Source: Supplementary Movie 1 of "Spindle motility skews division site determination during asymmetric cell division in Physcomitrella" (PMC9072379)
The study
TPX2 is a conserved microtubule-associated protein known from animal spindles. The authors find five TPX2 genes in the moss Physcomitrium patens, tag the proteins, make mutants and RNAi lines, and film dividing cells to learn what TPX2 does.

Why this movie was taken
It is part of the basic description of the proteins, in living apical caulonemal cells (tip-growing protonema cells) with no drug treatment. Each row is a different line, with one TPX2 gene tagged at its own locus: from top, TPX2-1-Citrine, TPX2-2-mNeonGreen (NG), NG-TPX2-4 and TPX2-5-NG. Columns: left, the tagged TPX2 (green); middle, microtubules (MTs) labelled by mCherry-tubulin (magenta); right, merged. The paper notes that ellipsoidal green signals outside the spindle and nucleus are autofluorescent chloroplasts. Single focal plane, one image every 30 s; the printed clock runs from 00:00 to 31:00 (min:s). Scale bar 10 µm.

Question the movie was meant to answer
Where is each TPX2 protein relative to the microtubules as the cell divides, and does its location or brightness change with time?

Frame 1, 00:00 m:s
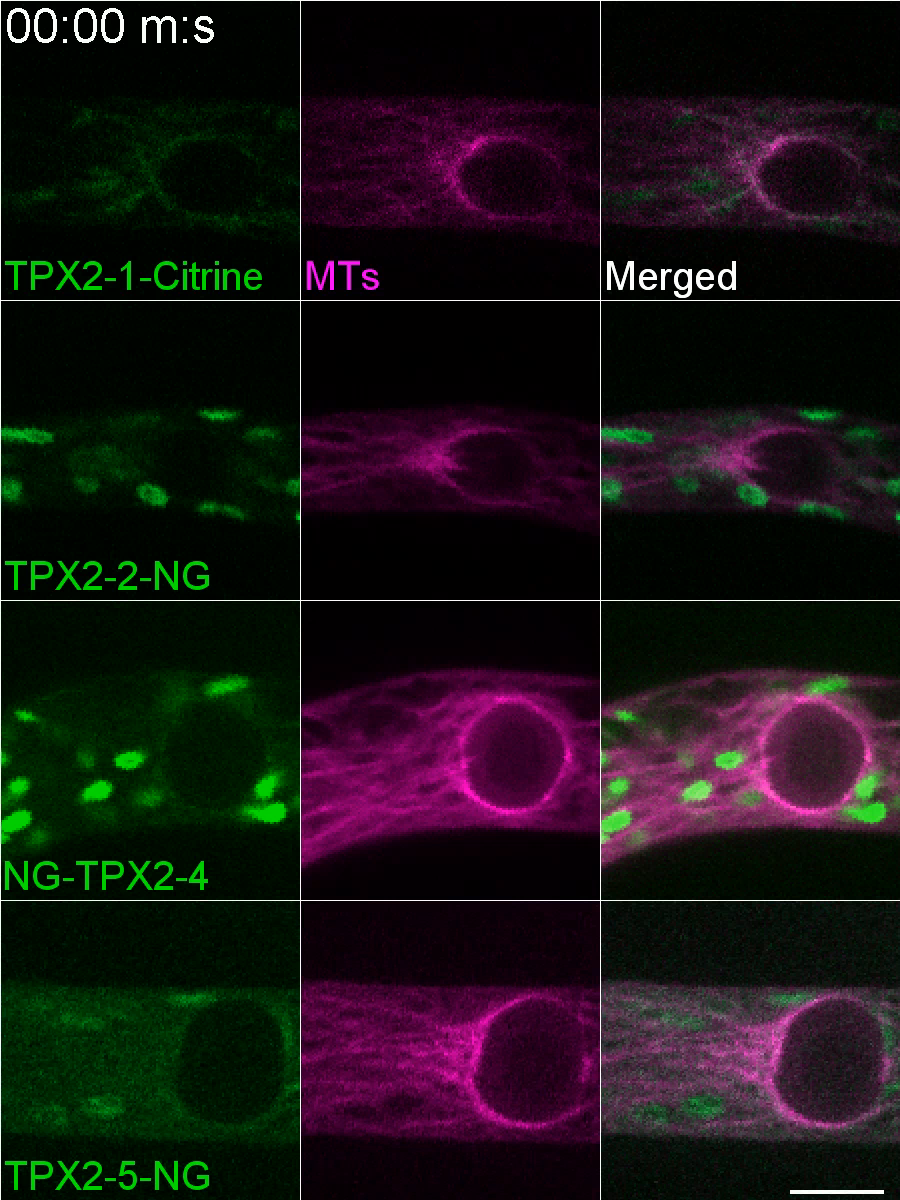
These apical caulonemal cells are about to build a spindle without centrosomes, so they must organise microtubules around the nucleus and chromosomes by other means. In animal cells, TPX2 promotes microtubule nucleation near chromosomes, activates Aurora A kinase and is held in the nucleus by importins until mitosis. Moss cells then build a phragmoplast, the microtubule array that guides the new cell plate. With each gene tagged at its own locus, the movie asks which of these arrays each TPX2 joins, and when.

All four cells are still before nuclear envelope breakdown, probably in prophase: tubulin is largely excluded from a smooth, intact nucleus and concentrates at its rim. Cytoplasmic microtubules run along the cell and converge on one side of the nucleus, most sharply in the TPX2-2 cell, so the perinuclear array is already polarised.

The TPX2 proteins already differ. TPX2-1 faintly decorates strands converging on the nucleus, matching microtubules. TPX2-5 is diffuse in the cytoplasm, with little visible preference for the perinuclear microtubules. TPX2-4 gives only a weak cytoplasmic haze, and TPX2-2 is hard to separate from background and chloroplast autofluorescence. None is enriched in the nucleus, unlike animal TPX2 before mitosis.

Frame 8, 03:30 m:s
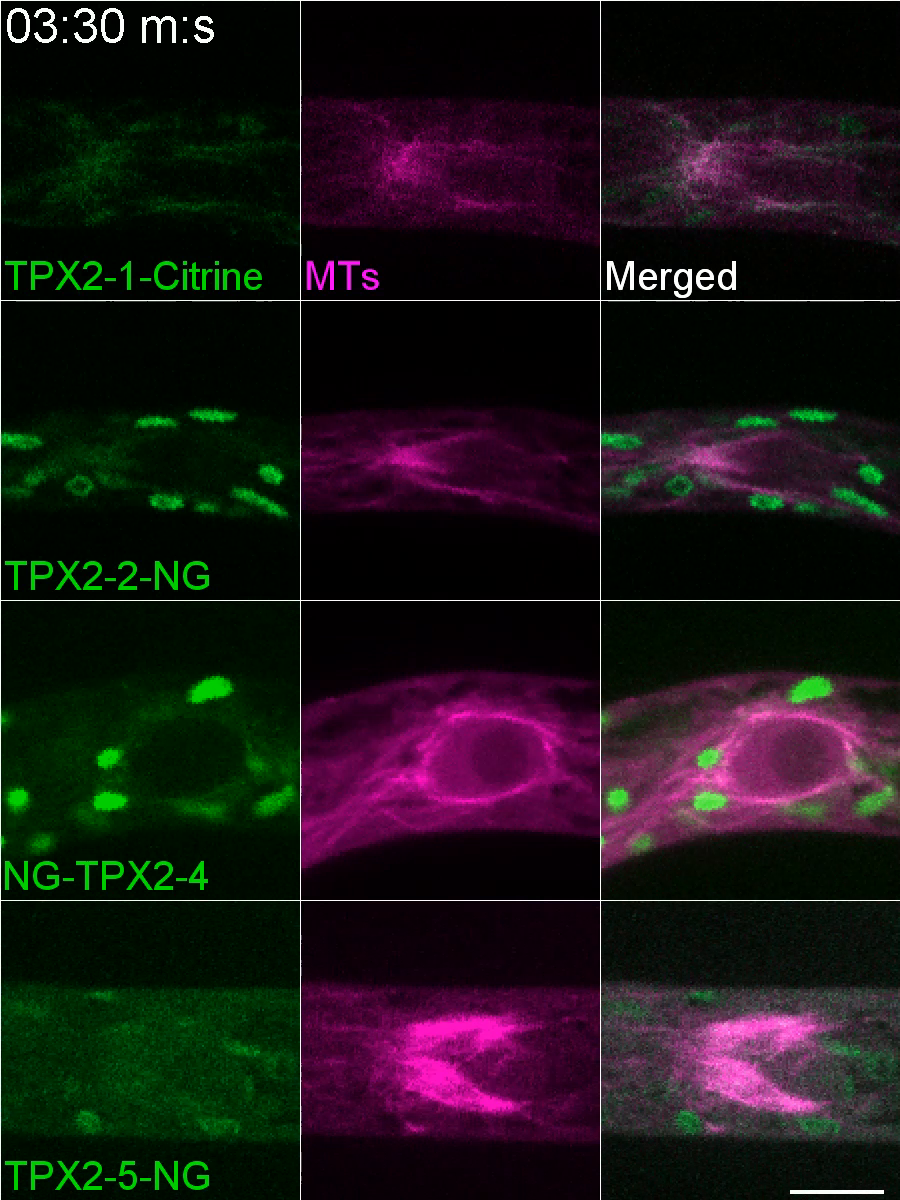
All four cells break down their nuclear envelopes in this interval, out of step, and begin turning the perinuclear microtubules into a spindle. The TPX2-5 cell goes first, between 01:00 and 02:00: tubulin and TPX2-5 enter the former nucleus, and over the next 90 s microtubules on the already dense side thicken into two heavy arms around the chromosome region. Such rapid gain probably reflects new nucleation and bundling, perhaps by γ-tubulin and augmin, starting from the prophase focus. The TPX2-1 and TPX2-2 cells follow at about 02:30–03:00. The TPX2-4 cell has only just begun: tubulin enters at about 03:00 around a darker core, probably chromatin, and the nuclear region then flattens along the cell axis.

TPX2-1 stays on microtubules, at the focus and along the strands flanking the nucleus. TPX2-2 gives at most a faint haze at its focus. TPX2-5 remains mostly diffuse despite its dense array, so microtubule abundance alone does not recruit it strongly here. TPX2-4 still looks depleted where tubulin has entered.

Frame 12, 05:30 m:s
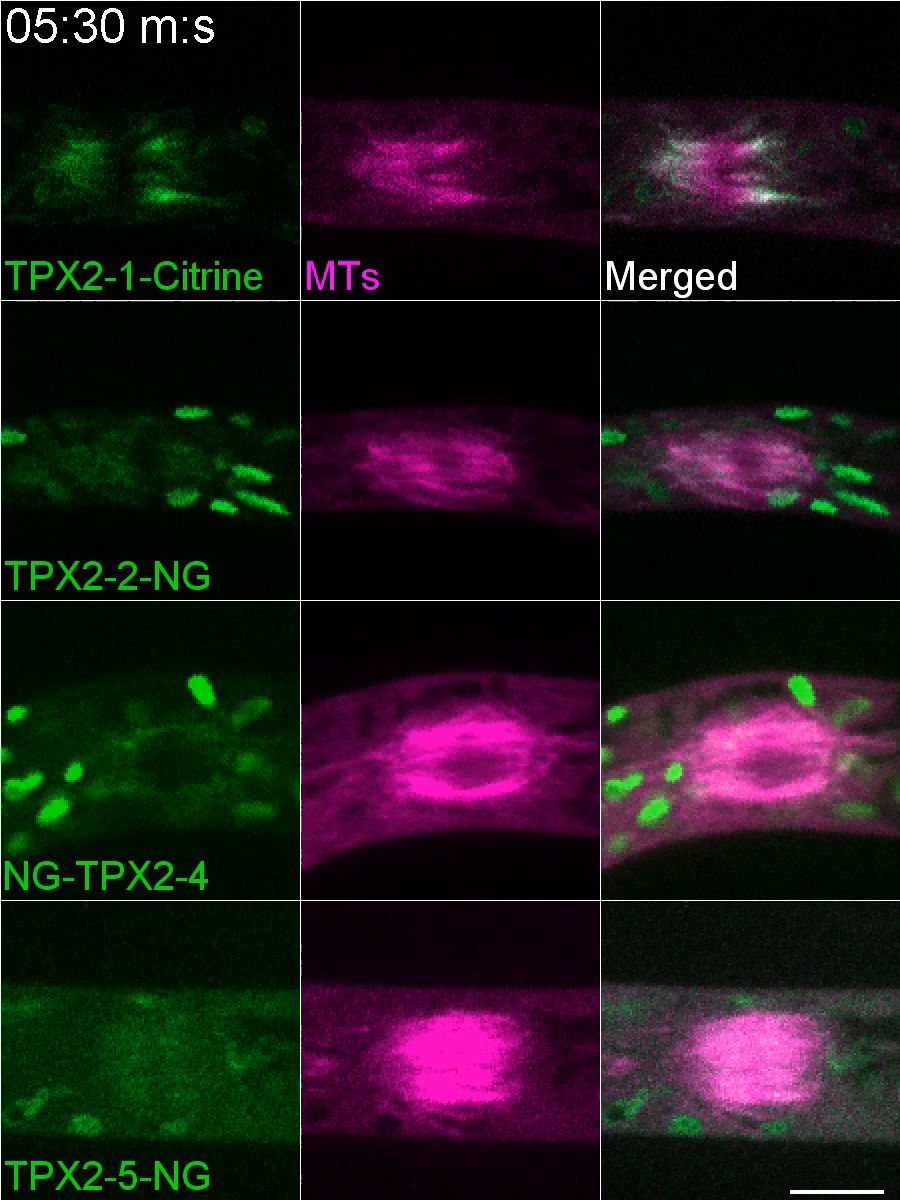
The cells turn lopsided prometaphase arrays into bipolar spindles, adding microtubules on the side that lagged. In the TPX2-5 cell, the two arms extend and fill in between 04:00 and 05:00, giving a compact, blunt-ended barrel. The TPX2-2 array, so sharply one-sided before, becomes an elongated spindle by 04:30–05:00. The TPX2-4 nuclear region flattens further, then bundles thicken along both flanks of a still dark, probably chromatin-filled core, most strongly after 04:30. Every spindle takes shape roughly 5–9 µm toward the microtubule-rich side from where its nucleus was centred, so the prophase focus probably helps set where it is built. In moss protonemata these prophase microtubules are known to be more abundant on the apical side (PMC5371999).

TPX2-1 now becomes clearly bipolar. It brightens on the arms opposite the original focus and forms two polar zones, leaving the microtubule-rich middle depleted, so it does not simply follow tubulin density. It may prefer minus-end-rich regions, as pole-enriched animal TPX2 suggests. The newer pole is still split into separate clusters.

TPX2-5 shows slight spindle enrichment, so its recruitment may lag behind microtubule assembly. TPX2-2 is faint, but by 05:00–05:30 its haze is already split by a dark equatorial band. TPX2-4 stays shut out of the core that tubulin has entered, with only faint strands around it.

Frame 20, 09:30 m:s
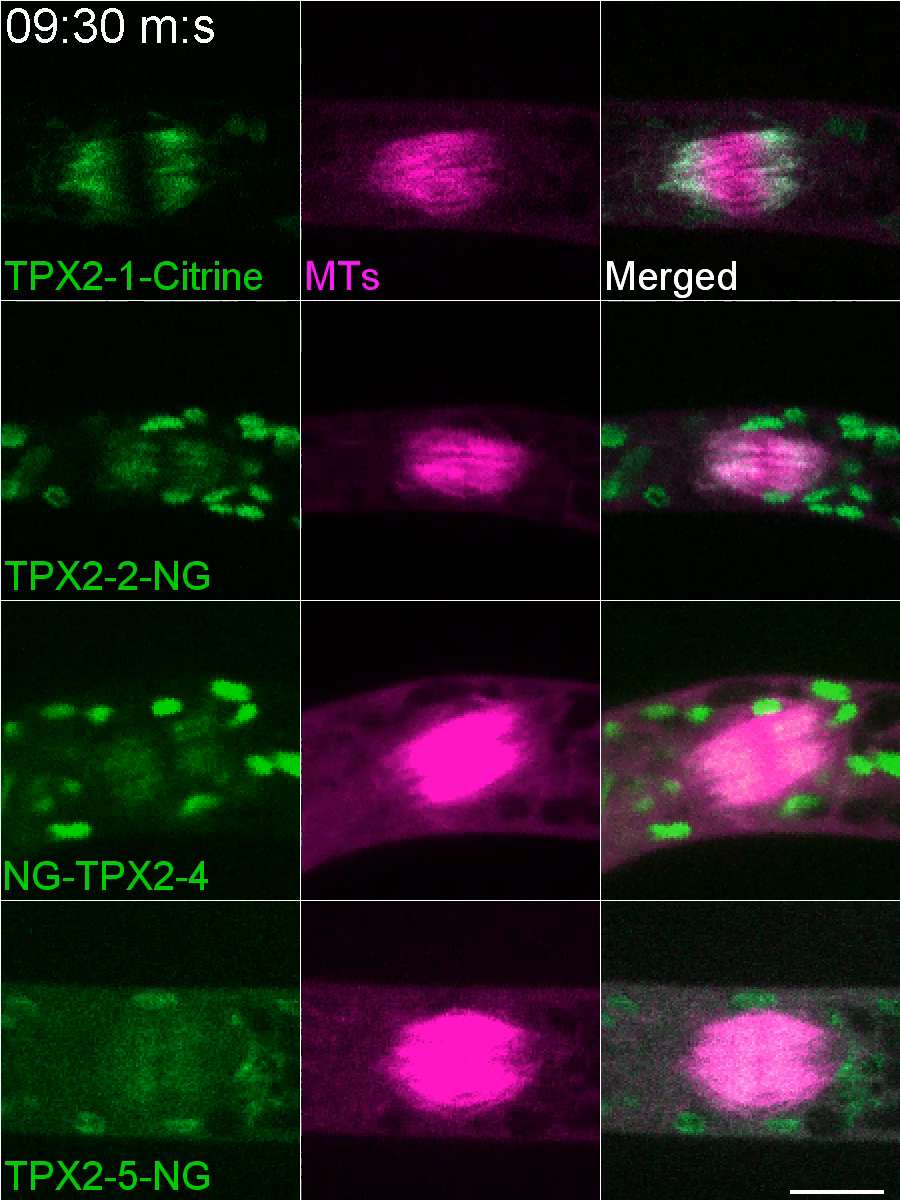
All four cells have reached a metaphase-like state: the spindles compact and fill in, and none yet lengthens or draws its halves apart as an anaphase spindle would. In the TPX2-4 cell, microtubules close over the dark core between 06:00 and 07:00, probably as chromosomes congress and kinetochore fibres form, and by 09:00 the whole spindle has tilted. The TPX2-2 spindle shortens from about 17 to 12.5 µm into a compact barrel of parallel bundles, as expected when fibres are being bundled and focused.

TPX2-1 gathers its split clusters into two matched half-spindle zones, brightest toward the poles, with a sharp gap at the equator that widens to about 4 µm. TPX2-2 brightens in its two zones, and TPX2-4 forms the same pattern from about 06:00–06:30 as it fills the region around the former core, so both join the spindle, more faintly. TPX2-5 remains only slightly enriched, but a narrow, shallow equatorial gap is already present. The shared depletion where microtubules are dense suggests avoidance of the midzone, where plus ends probably meet around the unlabelled chromosomes.

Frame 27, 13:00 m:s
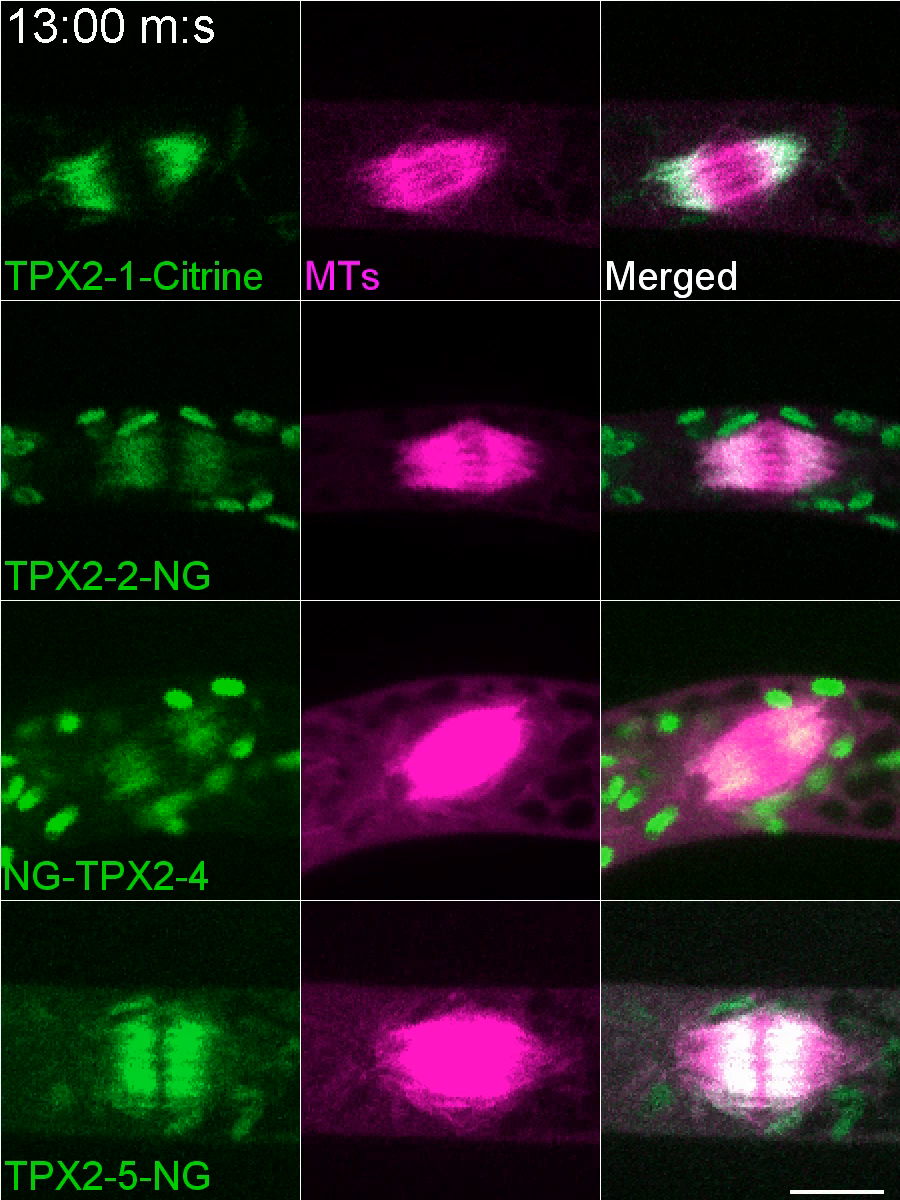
The cells probably enter anaphase here, out of step, and TPX2-5 loads abruptly onto its spindle as the TPX2-5 cell leads. That spindle tapers and stretches from about 13.7 to 17 µm between 09:30 and 12:30. TPX2-5 rises from 10:30–11:00 and forms two strong blocks by 12:30, while the cytoplasm beside the spindle loses about a quarter of its TPX2-5 and almost none of its tubulin. An existing pool is therefore probably recruited, perhaps because dephosphorylation as Cdk activity falls raises its affinity for microtubules. The microtubules were already dense, so their abundance is an unlikely trigger, though display saturation could hide a gain. TPX2-5 flanks a narrow equatorial gap and leaves the poles weak, unlike TPX2-1.

In the TPX2-1 cell, the two bright halves of the spindle draw apart from about 12:00, reaching 7 µm by 13:00, as expected if kinetochore fibres are shortening and pulling chromosomes poleward. TPX2-1 concentrates toward the poles as its gap widens to about 6 µm. In the TPX2-2 cell, a dim equatorial zone first parts the bundles at 13:00, so anaphase is probably starting. The TPX2-4 spindle tapers and lengthens from 12:30. TPX2-2 and TPX2-4 also brighten by about half on their half-spindles.

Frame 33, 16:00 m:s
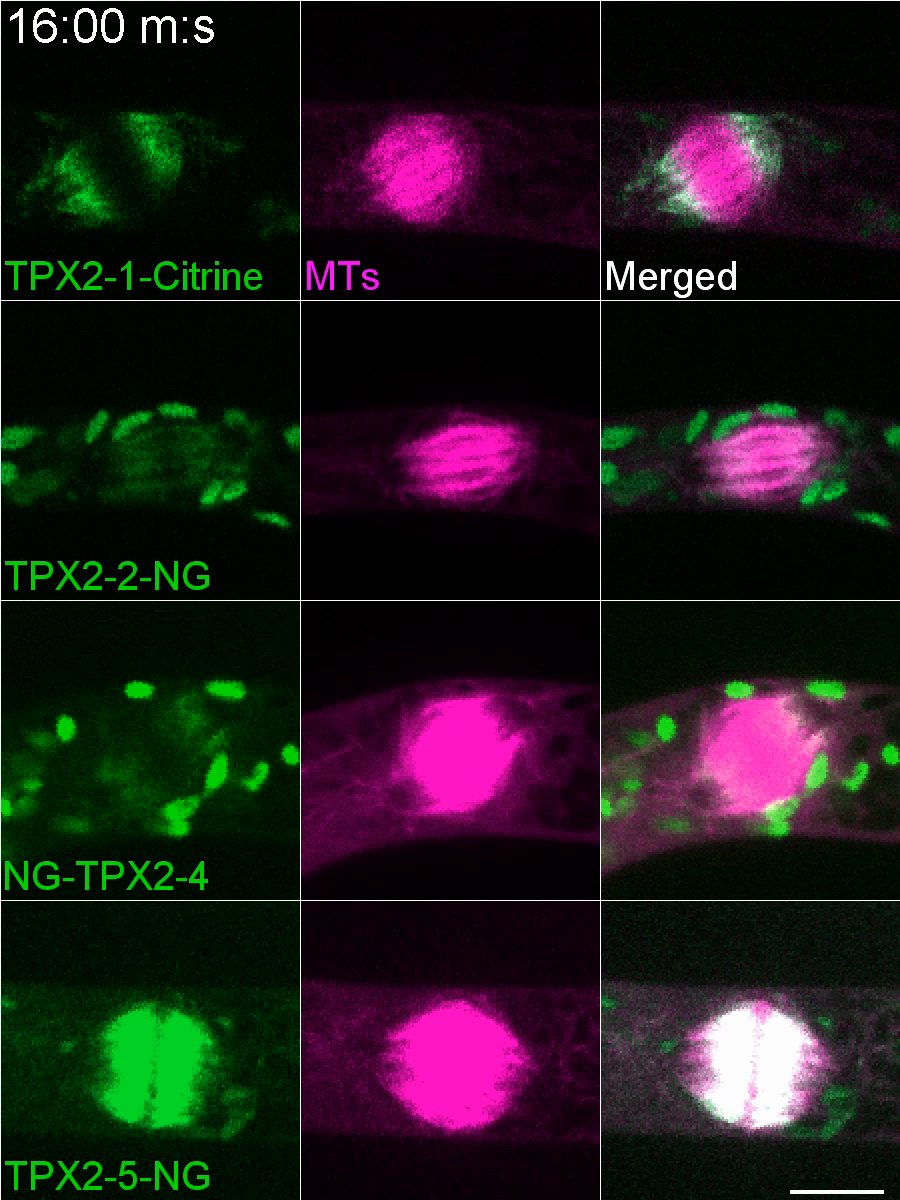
All four cells now complete what is probably anaphase and remodel their spindles into early phragmoplasts, losing polar microtubules while keeping and widening the midzone. The spindles reach their greatest length and then collapse: from about 15 to 11 µm in the TPX2-1 cell between 14:00 and 15:30, and from about 16 to under 13 µm in the TPX2-2 cell between 14:30 and 16:00. In the TPX2-2 cell, the bright fibre blocks first retract to about 9 µm apart by 14:00, leaving a dimmer interzone that bundles refill by 15:00, which supports chromosome separation. Dark, tubulin-poor notches cut into both ends of the TPX2-4 array, probably where separated chromatin sits.

The proteins now diverge. TPX2-1 is brightest and most compact at the poles at 13:30–14:00, then its caps fray into splayed strands, as if the pole is dispersing. TPX2-2 and TPX2-4 also peak at about 13:30–14:00 and lose nearly half their zone brightness by 16:00; they may unload or be degraded, as animal TPX2 is at mitotic exit. TPX2-4 still keeps two zones beside the array, while TPX2-2 lines the bundles with a shallower dip. TPX2-5 occupies more of the array as it spreads sideways from roughly 10 to 13 µm, still sparing a thin equatorial line, probably the plus-end overlap where the cell plate will form.

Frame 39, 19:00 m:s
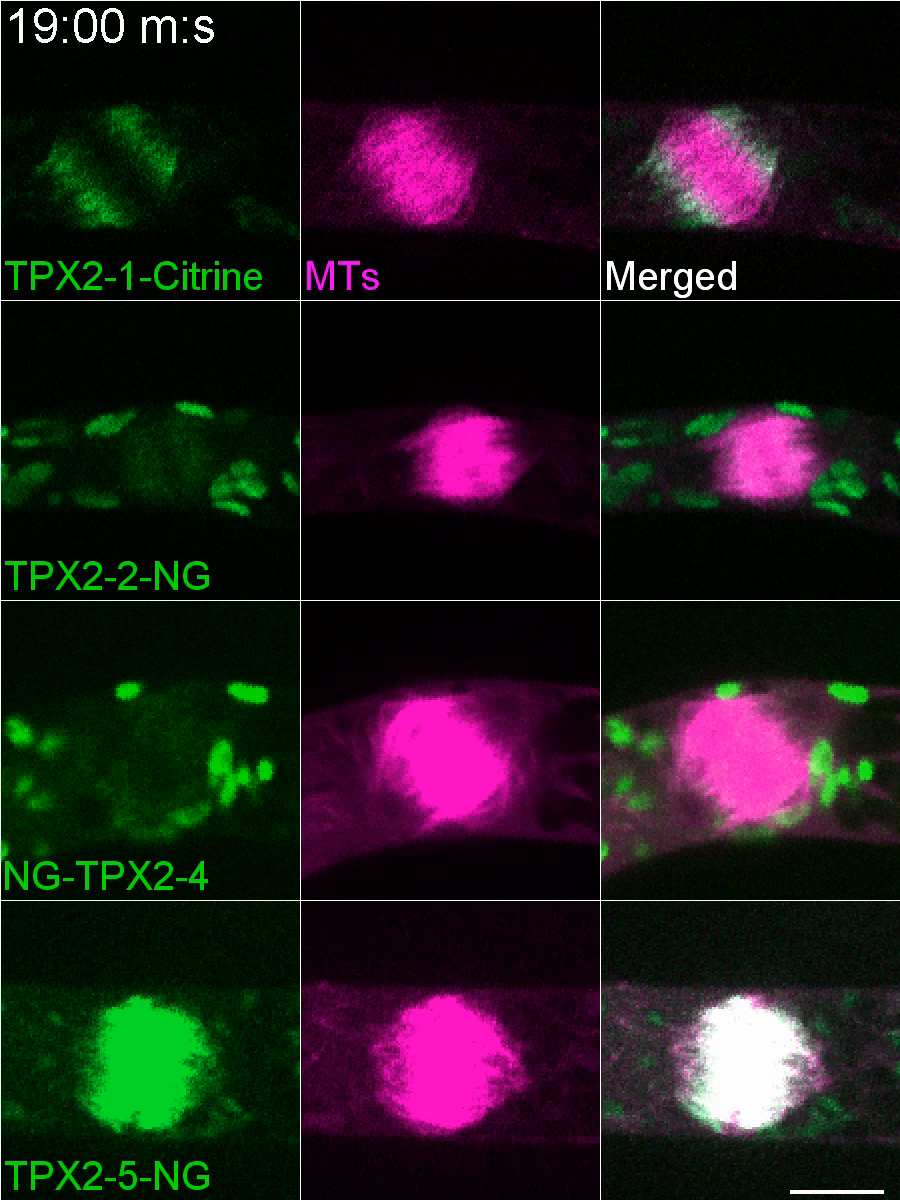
All four cells now consolidate their phragmoplasts, packing microtubules into short, broad arrays that can carry vesicles to the forming cell plate. The TPX2-2 cell changes most: its long, separate bundles merge and shorten into a compact block, mainly between 16:30 and 17:30. The TPX2-4 array broadens obliquely, with tubulin-poor pockets at both ends, probably re-forming nuclei.

TPX2-1 reorganises rather than leaving: its frayed caps become two flatter bands along the distal edges, where minus ends probably lie, still sparing the midzone. TPX2-5 covers more of its phragmoplast, and its equatorial gap fills between 16:30 and 18:00, though display saturation could hide a remaining dip. It also reaches farther toward the distal ends even as tubulin there thins and frays. Meanwhile its cytoplasmic level drops to about 60% of the metaphase level, so recruitment from that pool probably continues. TPX2-2 still coats the block weakly, with a shallow midline dip, and is fading. TPX2-4 keeps weak flanking zones until about 17:30, then its array falls to about the cytoplasmic level, supporting its unloading or loss at mitotic exit.

